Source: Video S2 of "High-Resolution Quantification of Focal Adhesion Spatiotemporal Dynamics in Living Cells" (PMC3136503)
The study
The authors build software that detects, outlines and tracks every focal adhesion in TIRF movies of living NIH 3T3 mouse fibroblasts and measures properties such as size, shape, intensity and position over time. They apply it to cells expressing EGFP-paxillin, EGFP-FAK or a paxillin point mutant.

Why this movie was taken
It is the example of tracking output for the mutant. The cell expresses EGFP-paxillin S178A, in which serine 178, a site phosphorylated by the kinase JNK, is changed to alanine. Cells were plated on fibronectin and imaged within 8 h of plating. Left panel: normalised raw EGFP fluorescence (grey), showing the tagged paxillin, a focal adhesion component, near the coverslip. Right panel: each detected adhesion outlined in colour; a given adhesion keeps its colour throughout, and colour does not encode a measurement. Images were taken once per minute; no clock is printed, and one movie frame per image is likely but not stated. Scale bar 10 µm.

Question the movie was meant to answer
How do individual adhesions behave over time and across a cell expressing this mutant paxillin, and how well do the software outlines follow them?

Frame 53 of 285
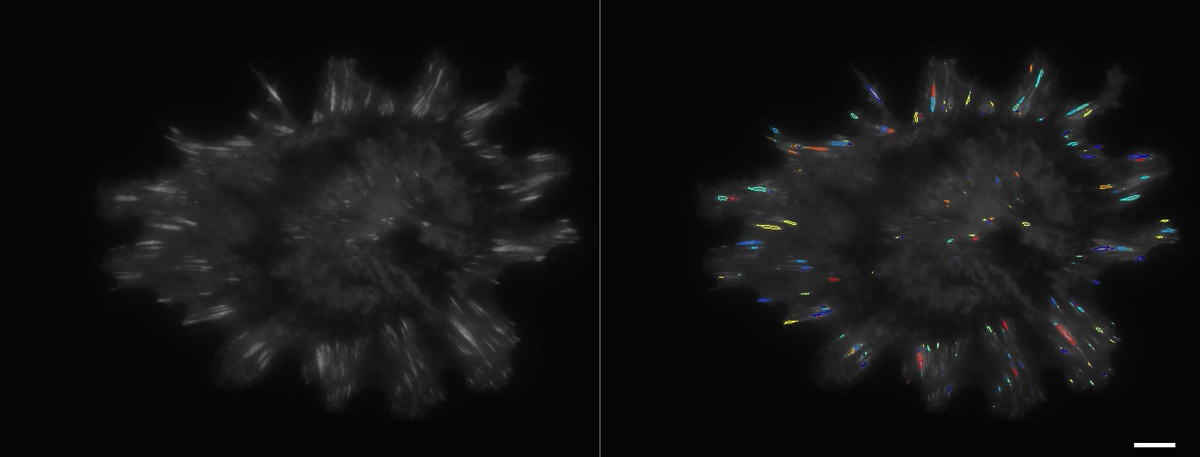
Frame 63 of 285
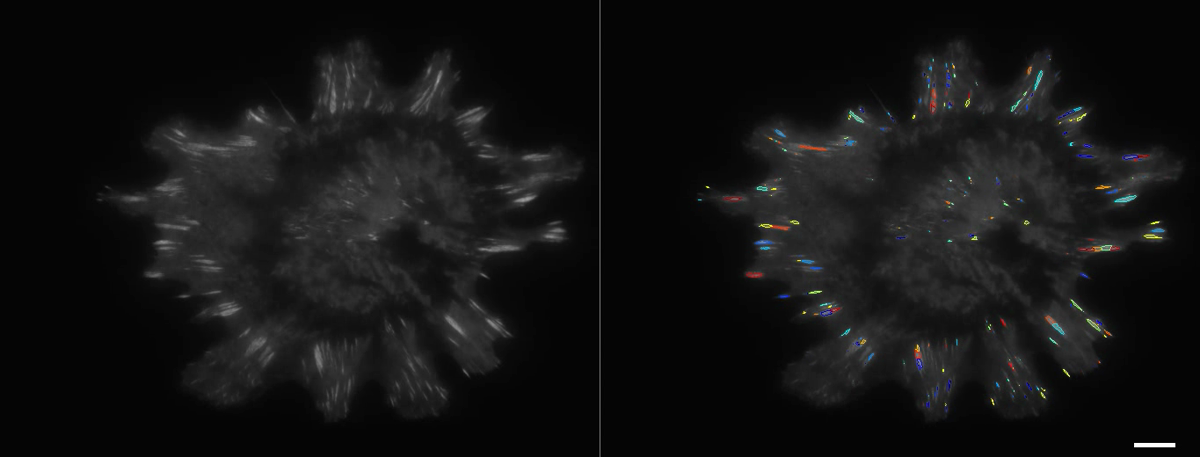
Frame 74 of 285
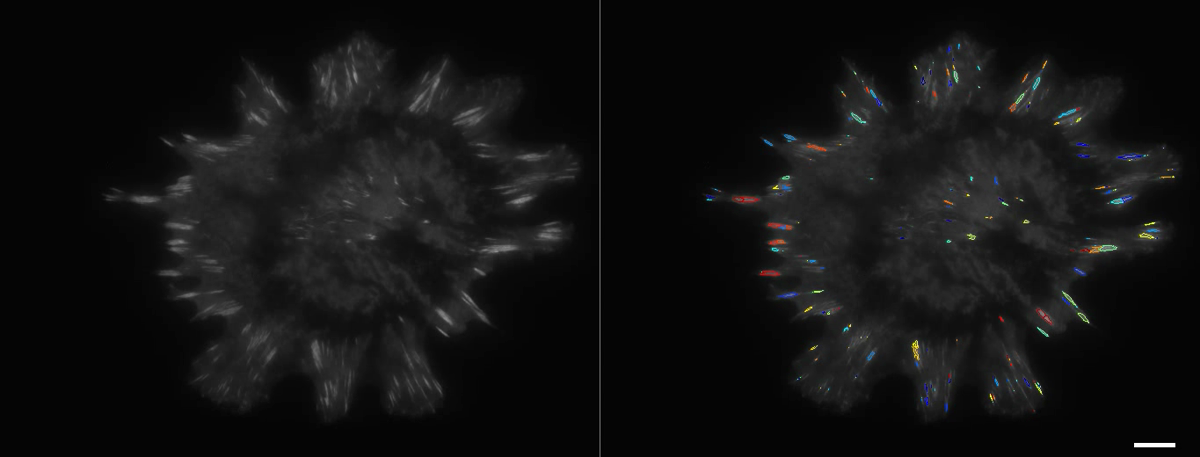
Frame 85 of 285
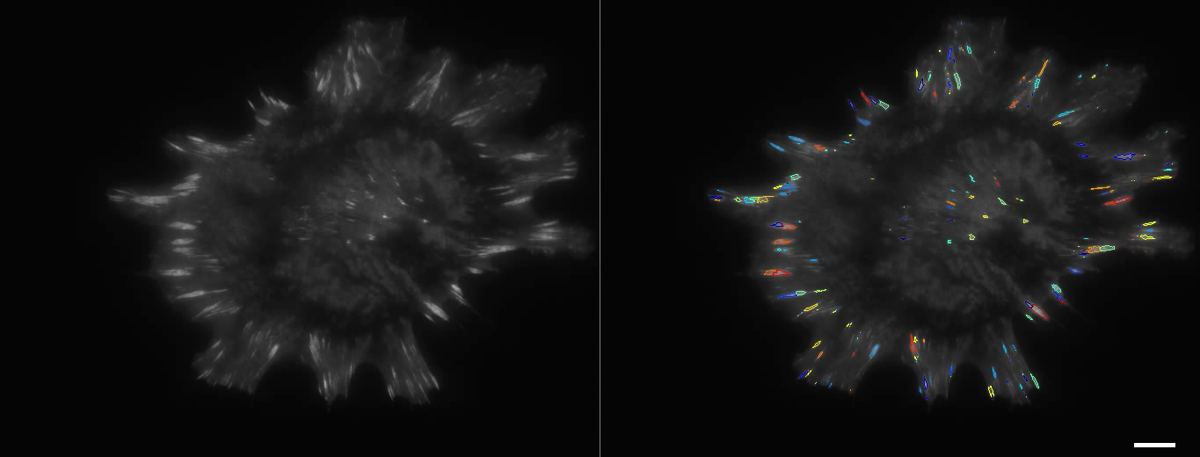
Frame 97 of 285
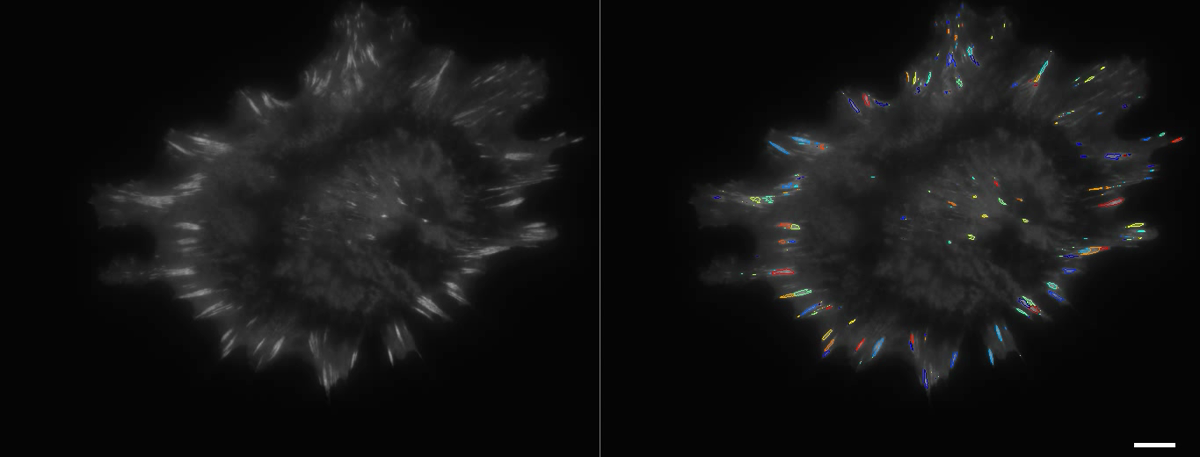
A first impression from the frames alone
Central adhesions described as fixed actually creep, some toward each other. Comparing close-ups far apart in time, a plaque on the left of the central group moves about 2 µm rightward. Two on the right move about 1.5–2 µm or more leftward, while one between them hardly shifts (seen, by eye). Their spacing therefore narrows by about 3 µm over about 230 frames. Opposite directions rule out simple stage drift. Others at the upper right of the group stay put, so the motion is not uniform. This revises the earlier statement that the central plaques stay fixed. Inference: a slow contraction of a ventral actin network, or elongation of opposed adhesions along shared fibres, could draw them together on an hours scale invisible in minute-to-minute viewing.

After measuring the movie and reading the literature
Adhesions under the cell slide toward each other
In one mutant-paxillin cell, 19 of 26 tracked bright adhesions under the cell's middle shifted by about 1 µm or more, several sliding toward each other; inward sliding from opposite sides is also seen in one wild-type and one FAK cell.

What cannot be tested comes first: these movies show no actin, myosin or fibronectin and no inhibitor, so the cause of the motion is inference.

The motion itself is real. I tracked central adhesions in the raw panel. In this one S178A cell 19 of 26 bright central tracks shifted by about 1 µm or more and 7 did not. The left plaque travels about 4 µm right and down, the right plaque 4.4 µm left, and two between them 3-4 µm up and left. All three left-to-right distances measured shrink by 3.5-4.7 µm after frame 53, but the middle-to-right distance widens slightly.

The first reader's steady creep needs correcting. For two of the three pairs most narrowing is over by about frame 100, and the four plaques slow markedly. Yet other tracks, born later, still travel 3-5 µm, so slowing belongs to particular plaques, not to the field.

Stage drift fails: motions are opposed and faint spots barely shift. One-sided growth fails for three of four plaques, whose trailing edges advance 2-3 µm; the fourth's late shift is mostly elongation. Displacement follows the long axis, median 7° in 15 elongated movers. Over frames 51-285 the field converges (p=0.0006, 21 of 25 inward), but windows before frame 150 are not significant and their inward fractions are near chance.

It repeats in both other movies, one cell each. In the wild type 29 of 33 left tracks move right and 15 of 16 right tracks move left; in the FAK cell 6 of 7 and 16 of 16. I set the dividing lines after seeing the tracks. The mutation is therefore not needed; whether it changes the rate is untested.

The best explanation is contractile sliding of fibrillar-like adhesions along ventral fibres. A serious variant is thin stress fibres beneath the nucleus with paxillin-bearing adhesions at both ends (PMC7877910), though their usual half-life of about 25 min is short for these plaques.

The source paper names adhesion sliding as future work and Fig 2C shows time-coloured central streaks in a wild-type cell, undescribed. Figs 6 and 7 do not show position over time. Figs 8 and 9 and the supplementary figures were not opened, only their captions read. The nearest opened paper, PMC9462884, treats inward translocation of such adhesions as established; the rate resembles published fibril growth. What is left is the facing-group geometry, and the primary papers most likely to hold it could not be opened. I call it a new case of a known kind.

Next test: all 21 wild-type and 9 mutant cells, with an actin marker and blebbistatin.

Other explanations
1. Cortical stress fibres beneath the nucleus with focal adhesions at both ends (PMC7877910) drawing their ends together. For: position, paxillin-positive ends. Against: typical half-life ~25 min (variable, to >1.5 h), whereas several plaques last >230 frames. About 20%; overlaps with the best reading.
2. Growth or treadmilling of the plaque: simple one-sided growth rejected for 3 of 4 named plaques, right for the fourth after ~126. Edge-to-edge turnover within a plaque cannot be separated from sliding here.
3. Stage drift/display: rejected (opposite directions, faint spots still), though some faint spots could be camera-fixed.
4. Identity swaps: unlikely for the four after frame ~75; the middle ridge has merging strands before ~60.
5. S178A needed: not supported, since the one wild-type and one FAK cell also do it. A difference in degree is untested.
6. Late spreading or settling of the cell: not testable; time since plating is not given for this cell.

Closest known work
Nearest opened: PMC9462884, which states as established that adhesions carrying alpha5beta1 translocate from periphery to centre under tension (citing Pankov 2000, Zamir 2000, Clark 2005, Lu 2020). Same: inward translocation. Differs: tensin/alpha5 markers; no opposed convergence in the passages read.
PMC7328166 (opened): centripetal translocation along actin.
PMC7360794 (opened): fibronectin fibrils lengthen at 37 nm/min; focal adhesions translocate centripetally.
PMC7877910 (opened): sub-nuclear cortical stress fibres with paxillin/vinculin adhesions at both ends; closest for opposed pairs, no hours-long convergence in the passages read.
PMC13322966 (opened): models sliding fibrillar adhesions, disassembly ~75 min.
Abstract only: PMC8007706, PMC11217342.
Could not be opened: PMC8335633 (Lu 2020), PMC2174533 (Pankov 2000), PMC3329624 (Clark 2005).
Left as new: only the description of facing central arrays converging over hours in these three cells.

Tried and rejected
Rejected: stage drift; one-sided growth for 3 of 4 plaques. A first tracking run gave no output and was replaced.
Against my reading: early-window divergence not significant and inward fraction near chance; middle-right spacing widens; 7 of 26 tracks move <1 µm; median net shift of bright spots per interval only 0.57-0.70 µm; 4 of 33 + 1 of 16 wild-type and 1 of 7 FAK left tracks go the wrong way.
Withdrawn: 'slide then lock' as a general course. Late S178A tracks still move (frames 100-285, 5.4 µm; 179-285, 3.5 µm), as do wild-type ones (24-198, 4.5 µm; 91-198, 3.9 µm), and the FAK centre is nearly empty by ~110. Slowing in the wild type was not measured.
The permutation tests in a check (both p<0.001) include peripheral tracks, so I rely on the central counts of a check. The endogenous paxillin background was not examined.

